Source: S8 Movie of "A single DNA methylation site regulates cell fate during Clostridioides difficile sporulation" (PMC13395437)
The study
The authors ask how DNA methylation by the enzyme CamA affects spore formation in this anaerobic gut bacterium. In sporulation a cell divides asymmetrically into a small forespore and a larger mother cell; the sigma factor σF is an early-acting regulator of the process.

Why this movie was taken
To follow individual cells that had already switched on σF when nutrients return. Wild-type cells (630Δerm background) carry a σF activity reporter, Pgpr::SNAP. They were grown 14 h on sporulation-inducing medium, labelled once with a fluorescent SNAP substrate, then spotted on a nutrient-rich agarose pad with cysteine in a sealed anaerobic chamber at 37 °C. Single panel: phase contrast in grey, with SNAP label apparently shown in red, marking cells or compartments where σF had been active before labelling. Unlabelled cells are also present. One image every 2.5 min for about 4 h; no clock or scale bar is visible. This is replicate 2.

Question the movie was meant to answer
What does each cell do after return to rich medium, and does this relate to whether and where it carries the label?

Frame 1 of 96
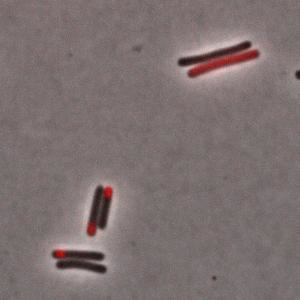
Sporulating *C. difficile* normally divides near one pole, and σF then becomes active in the small forespore while the larger mother cell prepares to engulf it. Here σF drives *gpr*-promoter expression of SNAP, which binds its fluorescent substrate covalently. Because the cells were labelled once, the signal records σF activity before the pad and should be diluted if a labelled compartment grows and divides. Rich medium now tests which cells can still leave sporulation and which are committed to it.

The cells have reached different points. Two neighbouring rods carry SNAP in a sharply bounded compartment at one pole, as expected for forespores behind a polar septum. A third rod's label seems to stop just short of its pole, which could mean a forespore already being engulfed, but the label is too coarsely resolved to separate this from a polar compartment. None is phase-bright, so none has visibly matured into a refractile spore.

One longer rod is labelled along its whole length, more dimly than the forespores. This is unusual: in earlier work in this strain background, the same type of reporter was found in forespores and not in predivisional cells [PMC3789829]. Perhaps σF became active here before, or without, a polar septum. Its similarly long neighbour and one of the shorter rods are unlabelled, so they serve as comparisons with little or no σF history. A single frame cannot show which cells are growing.

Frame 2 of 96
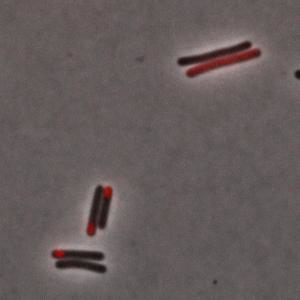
The cells have barely changed after 2.5 min on rich medium, an interval too short to reveal growth reliably: even a rod doubling in an hour would lengthen by only about 3%. The possible exception is the long pair: the rod labelled throughout, and perhaps its unlabelled neighbour, reach very slightly further at their ends. This would fit early elongation, but it is too close to measurement error to count as growth yet, so these two frames say nothing about a lag.

The three rods with forespores and their unlabelled companion keep essentially the same length. SNAP stays confined to the same compartments, with no visible spread into the mother cells, so the barrier between the two compartments is holding. None of the forespores has become phase-bright. The whole-cell label looks a little dimmer, but so does the entire image, so this is not evidence that growth is diluting SNAP.

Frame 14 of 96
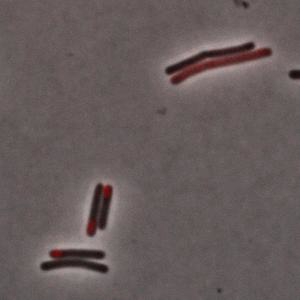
The cells have split into growers and near-arrested cells. Over about 30 min, the rod with SNAP throughout lengthens by about 40%, its unlabelled neighbour by about a quarter, and the unlabelled short rod by about a third. The three rods with forespores each gain only about 5%. Past σF activity therefore does not itself stop growth; confinement of that activity to a forespore goes with staying short, probably because those mother cells are already committed to sporulation.

The unlabelled long rod develops a sharp mid-cell bend, probably a hinge at a new division site, although growth against its neighbour could also buckle it. Its labelled partner curves alongside and stays labelled end to end, showing no forespore. Its SNAP falls by about a quarter, roughly what growth dilution predicts, but the forespores dim as much with hardly any growth, so bleaching or imaging probably contributes.

No forespore is phase-bright. The dark margin beyond the third rod's label is now less distinct, so engulfment there remains only a possibility.

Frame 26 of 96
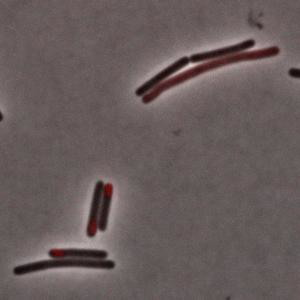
The unlabelled long rod completes a vegetative division at its bend, so that bend was a hinge at a division site rather than simple buckling. A notch forms there first, then a clear gap opens between two daughters of nearly equal length. Such near-medial division contrasts with the polar division of sporulation.

Growth continues beside it: the rod with SNAP throughout lengthens by about 40% in 30 min, similar to its unlabelled neighbour's two daughters combined, and the unlabelled short rod by nearly half. Earlier σF activity has therefore not measurably slowed the labelled rod, although it shows no constriction yet. Its SNAP dims while the forespores stay comparatively bright, which strengthens the case for dilution by growth.

The three rods with forespores gain only about 5%, consistent with commitment to sporulation. None has a phase-bright spore. The third rod's dark tip is visible again, but a slight channel offset could produce it, so engulfment remains unresolved.

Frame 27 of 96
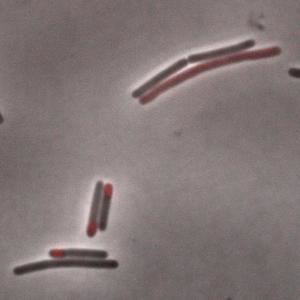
The growing cells keep elongating at about the same pace, and the three rods with forespores stay at the same length, so the split in fates holds over these 2.5 min. The rod with SNAP throughout and the unlabelled short rod each gain roughly 4%, close to the average rate of the previous half hour given the measurement error. The two new daughters of the divided rod also reach slightly further at their ends, so division has not interrupted their wall growth. The labelled rod still shows no constriction.

SNAP stays confined to the forespores, and none is phase-bright. Every cell turns paler, growers and forespore-bearing rods alike, but I would not read this as lysis: the whole background brightens at the same time, unevenly across the field, so focus or illumination probably explains it. For the same reason, the labelled rod's lighter appearance is not renewed σF activity; SNAP made after the single labelling would probably not be stained.

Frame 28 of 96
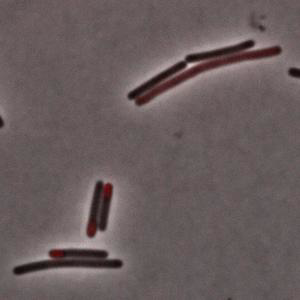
The two daughters of the unlabelled rod are now separating mechanically as well as growing. Their new poles, end to end with a gap a frame ago, slip slightly out of line and sit side-stepped, so little wall can still join them. Continued elongation of both daughters, alongside their labelled neighbour, probably pushes them past each other.

The rod with SNAP throughout lengthens by about another 3%, and the unlabelled short rod by about 4%, so growth holds its pace. The labelled rod's gentle curve sharpens into a kink near its middle, beside the daughters' junction. This could be an early hinge at a division site, as in its neighbour, but no constriction shows and the shifting daughters could simply be bending it.

The three forespore-bearing rods do not measurably lengthen in 2.5 min, and their SNAP stays confined with no phase-bright spore. All the cells that paled are dark again, which confirms that they had not lysed.

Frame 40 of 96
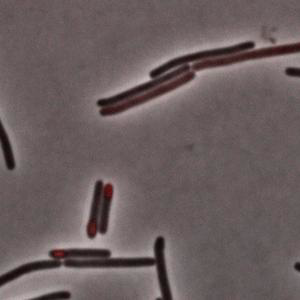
The rod with SNAP throughout has now divided, so past σF activity did not stop it returning to vegetative growth. About 20 min into this half-hour a gap opens at its kink, confirming that the kink marked a division site, even if the sliding neighbours helped bend it. The split is roughly medial, unlike polar sporulation division, and both daughters inherit diffuse SNAP. The label is fainter, as expected when old protein is shared through more cytoplasm. This cell probably never locked σF into a forespore.

The unlabelled short rod divides near its middle at about the same time. The earlier pair of unlabelled daughters each lengthen by roughly half, sliding further past one another, and growing unlabelled rods enter from outside.

The three forespore-bearing rods gain at most about 5% and do not divide, but they are not idle. The left paired forespore swells from mother-cell width into a bulb about 15% wider, and by the end the third forespore's core is just becoming paler in phase. Their SNAP stays confined and comparatively bright, and none is phase-bright yet. Development of the forespores is therefore probably still advancing after nutrients returned.

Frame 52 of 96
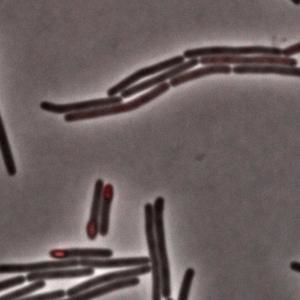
All four daughters of the long pair divide again within about 15 min, so the rod once labelled throughout is fully back in vegetative cycling. The labelled daughter that stays in view lengthens, with its progeny, by roughly two-thirds in 30 min, matching its unlabelled neighbours, so past σF activity still leaves no measurable growth cost. That daughter divides off-centre, at about one-third of its length, but this is not a sporulation septum: both products keep elongating and SNAP stays diffuse in each, fainter as growth dilutes it. The unlabelled short rod's descendants also divide and slide past each other into a spreading microcolony.

The three forespore-bearing rods hardly lengthen and do not divide, but all three forespores are changing. The third's core turns steadily paler within the SNAP signal, with a dark cap still between it and the pole. This could be the start of phase-brightening, as the core loses water and the cortex forms, and it favours completed engulfment. The left paired forespore is now a clear bulb with a slightly paler centre, and the right begins to bulge but stays dark. Sporulation therefore probably continues despite plentiful nutrients.

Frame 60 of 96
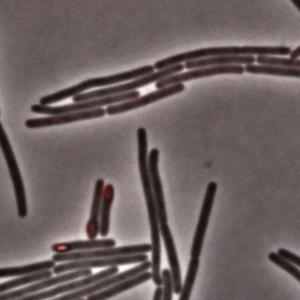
The third forespore is maturing into a refractile spore even though the cells around it are multiplying. The paler core seen earlier brightens steadily and is now sharply bright within a darker rim, as expected when an engulfed core loses water and the cortex thickens. This strengthens the case for completed engulfment and continued commitment. The stronger combined signal need not mean more SNAP, because phase brightness adds to it in the overlay. This mother cell barely lengthens; its shift toward the pair is passive, driven by the microcolony expanding beneath it.

The pair is slower: the left forespore stays swollen and only slightly pale, while the right remains dark, so the three cells are not synchronised.

In the lineage labelled throughout, two more cells divide near their middles after rapid elongation, and one product slips beside its relative. The longer labelled rod's descendants gain about half its length in 20 min, similar to unlabelled neighbours, while their diffuse SNAP fades further. Unlabelled rods also push deep into the open space.

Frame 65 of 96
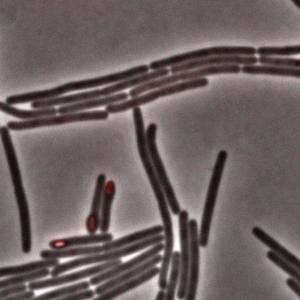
The returned vegetative cells keep growing fast and separating cleanly, while the sporulating cells stay out of the cycle. Over 12.5 min the labelled lineage lengthens by about a quarter, as do its unlabelled neighbours, so earlier σF activity still carries no visible growth cost. Its diffuse SNAP stays faint, and two labelled sisters slip out of line.

Two unlabelled rods divide near the forespore-bearing cells. In each, a narrow constriction opens into a gap, then the new poles sidestep between successive images. The septum is probably complete before hydrolases cut the last shared wall, and growth pressure then displaces the daughters. Another long rod reaches the labelled microcolony and bows as it keeps elongating.

The third forespore's core brightens further and sharpens, consistent with continuing dehydration and cortex formation; its mother cell does not lengthen. The paired forespores lag: the left is swollen with a slightly paler core, and the right has no clear bright one. Neither sporangium grows, and both drift passively.

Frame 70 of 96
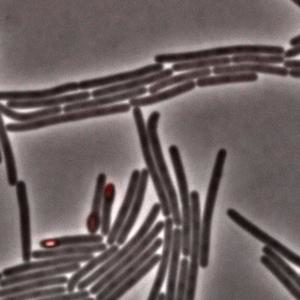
The growing cells have entered another burst of division, and crowding now reshapes the microcolony. Two unlabelled rods part from their end-to-end sisters just below the forespore pair, then swing steeply into open space. Packed neighbours and the long upright rods probably block lengthwise expansion, so pressure from elongating cells folds each chain at its newly cut junction. A neighbouring rod is pushed outward farther than its own growth would explain.

At least two rods in the faintly labelled lineage divide near their middles within the first 5 min. The lineage again lengthens by about a quarter, like its unlabelled neighbours, and no new forespore appears in either.

The third sporangium keeps its length while neighbours push it aside. Its core brightens a little further, suggesting maturation continues; the spore remains inside an intact mother cell. The paired sporangia also stay short: the left forespore is swollen without a sharp bright core, and the right changes little. Their lag could mean slower development or an arrest, which these frames cannot distinguish.

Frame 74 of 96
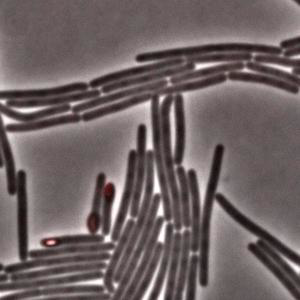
The vegetative cells keep cycling, and their growth now packs the microcolony into upright files. Clearly traceable rods, including faintly labelled descendants, lengthen by about a fifth in 10 min, so past σF activity still shows no cost. One lower cell of the long chain divides late in the interval, with a new gap between its daughters.

An unlabelled upright rod shows how division reshapes the group: it narrows, a gap opens over about 5 min, and its upper daughter swings upright until its tip reaches the chain. The fan beside the forespore pair also rotates upright. One rod there lengthens by roughly a quarter and slides forward, probably pushed by the sister behind it. Contact and sliding, rather than motility, can explain these movements.

The three sporangia neither lengthen nor divide. Inside its intact mother cell, the third's core keeps brightening, by about a fifth in these 10 min, so the spore is still maturing, probably by further core dehydration. The paired forespores remain swollen and dark or nearly so, so their lag persists; slow development and arrest are still indistinguishable.

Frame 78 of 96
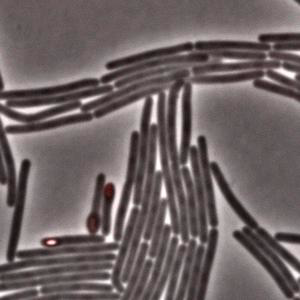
The vegetative population keeps cycling, and cell separation again sets how the packed files rearrange. The long unlabelled rod beside the upright group pinches near mid-cell about halfway through the interval, a gap opens by 7.5 min, and by 10 min the upper daughter has swung through vertical to lie against its neighbours. That quick swing after slower elongation suggests that cutting the last shared wall creates a hinge, which surrounding growth then folds. The long outer rod of the upper chain divides near its middle over the same minutes, but its daughters stay aligned.

Growth also pushes on neighbours: the upright files press further into the chain, which bows outward. A horizontal rod below the third sporangium lengthens by about a fifth and shoves the base of an upright rod aside, tilting it.

The three sporangia neither grow nor divide. The rod beneath the third extends past it without dragging it. Its core brightens by about another 15%, so maturation continues, while the paired forespores still show no bright core; slow development and arrest remain possible.

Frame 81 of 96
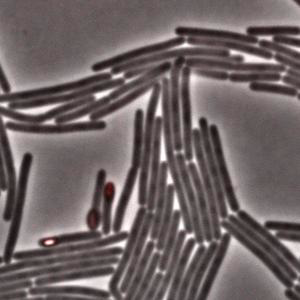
The growing files now act as a wedge: continued elongation drives upright rod tips into an end-to-end junction of the upper chain. Over 7.5 min the chain peaks there, and one tip has pushed between its cells. Cut junctions carry no shared wall, so they probably yield before intact rods do. The outer daughters, aligned in my last note, slip past each other within the first 2.5 min, so their separation was only delayed.

Division continues meanwhile. A long central upright rod splits within the first 2.5 min, and a lower rod of the chain opens a gap near its middle by the end. A left-hand upright rod kinks near mid-length without a gap, perhaps an early hinge. Another rod swings up against the fan as it meets the neighbouring group.

A traceable unlabelled rod lengthens by about 15%, while the three sporangia gain nothing. The rod beneath the third tilts it passively. Its refractile core persists; the paired forespores remain without bright cores, so their lag is unresolved.

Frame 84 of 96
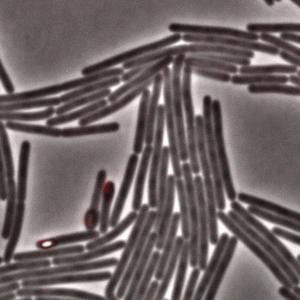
The vegetative cells go through another round of division, and growth now drives opposed files between each other. The central upright files push their lower ends down between rods that met them nearly end to end, splaying that group apart. The steady sliding suggests weak attachment between cells.

The kinked left-hand upright rod opens a gap at its bend, confirming a division hinge. The lower chain rod, about 14% longer, splits near its middle. The rod beneath the third sporangium bends, then separates, its free daughter swinging up toward the paired sporangia within about 5 min; a neighbour below it divides without folding.

The three sporangia do not lengthen. The third keeps its refractile core, now brightening only slightly; the left paired forespore shows only a faintly pale centre, and the right none. SNAP overhangs two forespores' edges, which reflects how coarsely the label is recorded rather than protein movement. Engulfment of the third forespore therefore rests mainly on its bright core, which is set back from the pole behind a dark cap.

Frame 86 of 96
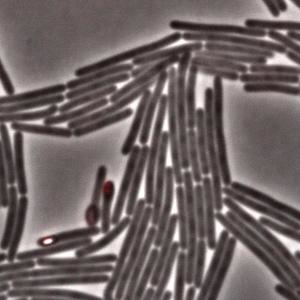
The growing cells cut several more division sites within 5 min, and each fresh cut lets crowding refold the files. The two daughters of the lower chain rod start nearly in line; within 2.5 min the free one hinges up toward the chain, then its angle steepens more slowly. At the left edge, an upright rod opens a gap at its constriction and bends there, and its neighbour divides too. Two upper-chain rods also separate, still aligned.

In the left-hand upright pair, the daughters stay end to end at first, then the lower slides past the upper. The outermost upright rod moves toward the chain far more than its own lengthening of less than a tenth explains, so cells at its base are probably pushing it.

The daughter beneath the third sporangium slips under its sister. The three sporangia do not grow; the third keeps its refractile core, and the left paired forespore's faint paling is too slight and variable to count as maturation.

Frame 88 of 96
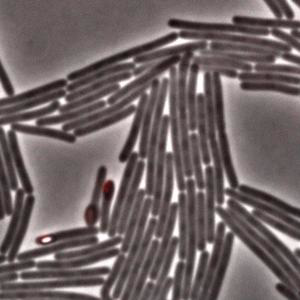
Growth pressure now pushes back on folds that earlier divisions created. The daughter that swung up from beneath the third sporangium is pressed down again: the upright rods' lower ends advance into its corner, and within 5 min it slides outward and lies nearly parallel to its sister. A swing after separation is therefore provisional, set by whichever neighbours push hardest. The left-edge pair instead buckles further at its cut junction, bowing into open space.

One central upright rod shows the separation sequence closely: a faint narrowing becomes a gap within 2.5 min, and the new poles sidestep in the next 2.5. This rapid parting fits a completed septum being cut. A long rod at the lower left constricts, then separates, and a horizontal rod nearby also divides. Two right-hand upright tips reach the chain.

The three sporangia neither lengthen nor divide. The third keeps its refractile core; the paired forespores gain none, leaving slow development and arrest both open.

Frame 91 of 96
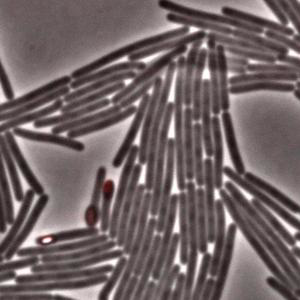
Growth of the upright files has now pried the upper chain apart. Its right-hand arm pivots upward fastest in the first 2.5 min, then more slowly, while two right-hand upright tips push in among the chain's cells. That quick start suggests strain released as a weak contact yields; continued elongation would then supply the slower opening. Several tips overlap paler chain rods, so crowding has probably forced some cells partly over others.

The long outermost upright rod divides: a gap is clear by 5 min, and its lower daughter then splays away from the file. The rods meeting it from the right are carried upward at their inner ends and tilt more steeply. The left-edge pair also buckles further into open space at its cut junction.

A rod beneath the third sporangium lengthens by roughly a tenth, but none of the sporangia does. The third keeps its refractile core, and neither paired forespore brightens. With SNAP in the growing lineage now too faint to tell from background, its ancestry rests on tracking.

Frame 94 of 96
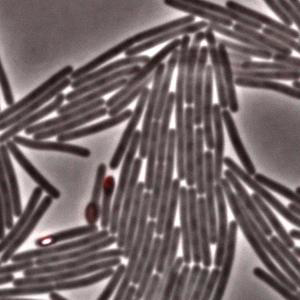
Growth pressure is now shearing cut junctions and peeling whole files apart. The two outermost upright rods swing their lower ends outward over the last 5 min, opening a gap behind them, while a rod from below moves up into their base. That rod probably wedges them off the file, because the opening is far larger than their own elongation could explain.

The upper chain's outer rods lift away from the long diagonal rod beneath them, and its inner rods slide outward. On its left arm, an end-to-end junction holds until the last 2.5 min, then sidesteps, suggesting strain builds before a weak contact gives. The left-edge rod also slips past its partners, mainly by rotating.

A free rod below the chain lengthens by about 10%. A lower-right rod opens a division gap, and a central upright rod shows faint narrowing.

The three sporangia stay short: the third keeps its refractile core, while the paired forespores still do not brighten.

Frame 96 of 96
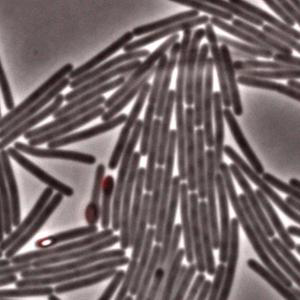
The vegetative cells finish several more divisions. The central upright rod's faint narrowing becomes a clear gap within 2.5 min, as does a lower-left horizontal rod's; the latter's poles then shift slightly out of line. In the chain's left arm, the long outer rod narrows at its bend, then parts and sidesteps by 5 min, consistent with crowding folding a nearly cut division site. Upright files push their lower ends between the rods below and splay them. A dark, round profile appears nearby, perhaps a crowded cell tipped out of plane, though debris is possible.

The three sporangia show no lengthening in these 5 min and none has divided in about 4 h. Their whole gain since the start is only about a fifth in length, nearly all of it in the first two hours, while the growing lineages divided repeatedly. The third keeps its refractile core, whose brightness has levelled off. The right paired forespore is phase-dark, and the left remains swollen to about half again its starting width without a bright core; slow maturation and arrest remain unresolved.

Here, label confined to a forespore predicts no return to division, whereas the one rod labelled throughout resumed it. With so few labelled cells, this supports compartment-linked commitment without proving it.

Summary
In sporulating *C. difficile*, σF normally becomes active in the forespore after polar division. Here Pgpr::SNAP, labelled once, marks where it had been active before nutrients returned. At the start, three rods carry label confined to one end, one is labelled throughout and others are unlabelled. By about 30 min, the whole-labelled rod is about 40% longer and unlabelled rods 25–35% longer, while the three sporangia gain only about 5%. The unlabelled long rod divides by about 60 min. The whole-labelled rod and the short unlabelled rod divide near mid-cell at about 90 min. Their descendants keep dividing, and diffuse SNAP fades below detection, as expected from growth dilution, probably with some bleaching. Growth and cell separation then fold, slide and wedge the files until the microcolonies meet. One forespore begins to pale at about 1 h 40 min, is clearly refractile by 2.5 h and brightens until about 3.5 h, consistent with core dehydration and cortex formation. The paired forespores swell from about 1.5 h but never become bright. By about 4 h no sporangium has divided; each has lengthened by only about a fifth, mostly in the first two hours, and the refractile spore remains inside its mother cell.

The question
Label location, rather than label itself, predicts fate here. All three cells with forespore-confined SNAP elongate only slightly, then stop, and never divide (frames 1, 28, 70, 84, 96). One makes a refractile spore; the other two reach no clear endpoint. The rod labelled throughout elongates at least as fast as its unlabelled neighbours and divides (frames 14–52), so earlier σF activity can be followed by vegetative growth. Tracked unlabelled cells also grow and divide. The other replicate, S7 Movie, agrees: its two brightly whole-labelled rods divide, and its rod with label at one end makes a refractile spore. The movie answers the question partly: the split in fates is clear, but it rests on three sporangia and one whole-labelled rod. It cannot show whether the septum, σF confinement or a later step imposes commitment, and it contains no *camA* mutant.

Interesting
1. The paired forespores bulge wider than their mother cells, the left from about frame 40 and the right from about frame 52, without brightening. The left pales a little by frame 52 and then stays at that level. They may be arrested before cortex formation or simply slow. The swelling is clear; its cause is uncertain. Membrane dyes, a cortex label, later-sigma-factor reporters and longer imaging would distinguish these.

2. The whole-labelled rod resumes growth without a visible lag. In earlier work in *C. difficile*, Pgpr-SNAP was confined to forespores, depended on *sigF*, and received no significant contribution from σG, whereas in two other clostridia σF is active before asymmetric division [PMC3789829]. σF may therefore have become active early here and then switched off, or the promoter may be leaky. The recovery is certain, its origin is not. The same reporter in a *sigF* mutant, membrane staining and repeat SNAP labelling would test this.

3. Daughters often stay aligned briefly, then sidestep or swing within 2.5–5 min. Hydrolases may cut the last shared wall and leave a weak hinge that crowding folds. I am fairly confident of the sequence, less of the mechanism. Faster imaging with wall dyes, in hydrolase mutants and at low density, would separate wall cutting from crowding.

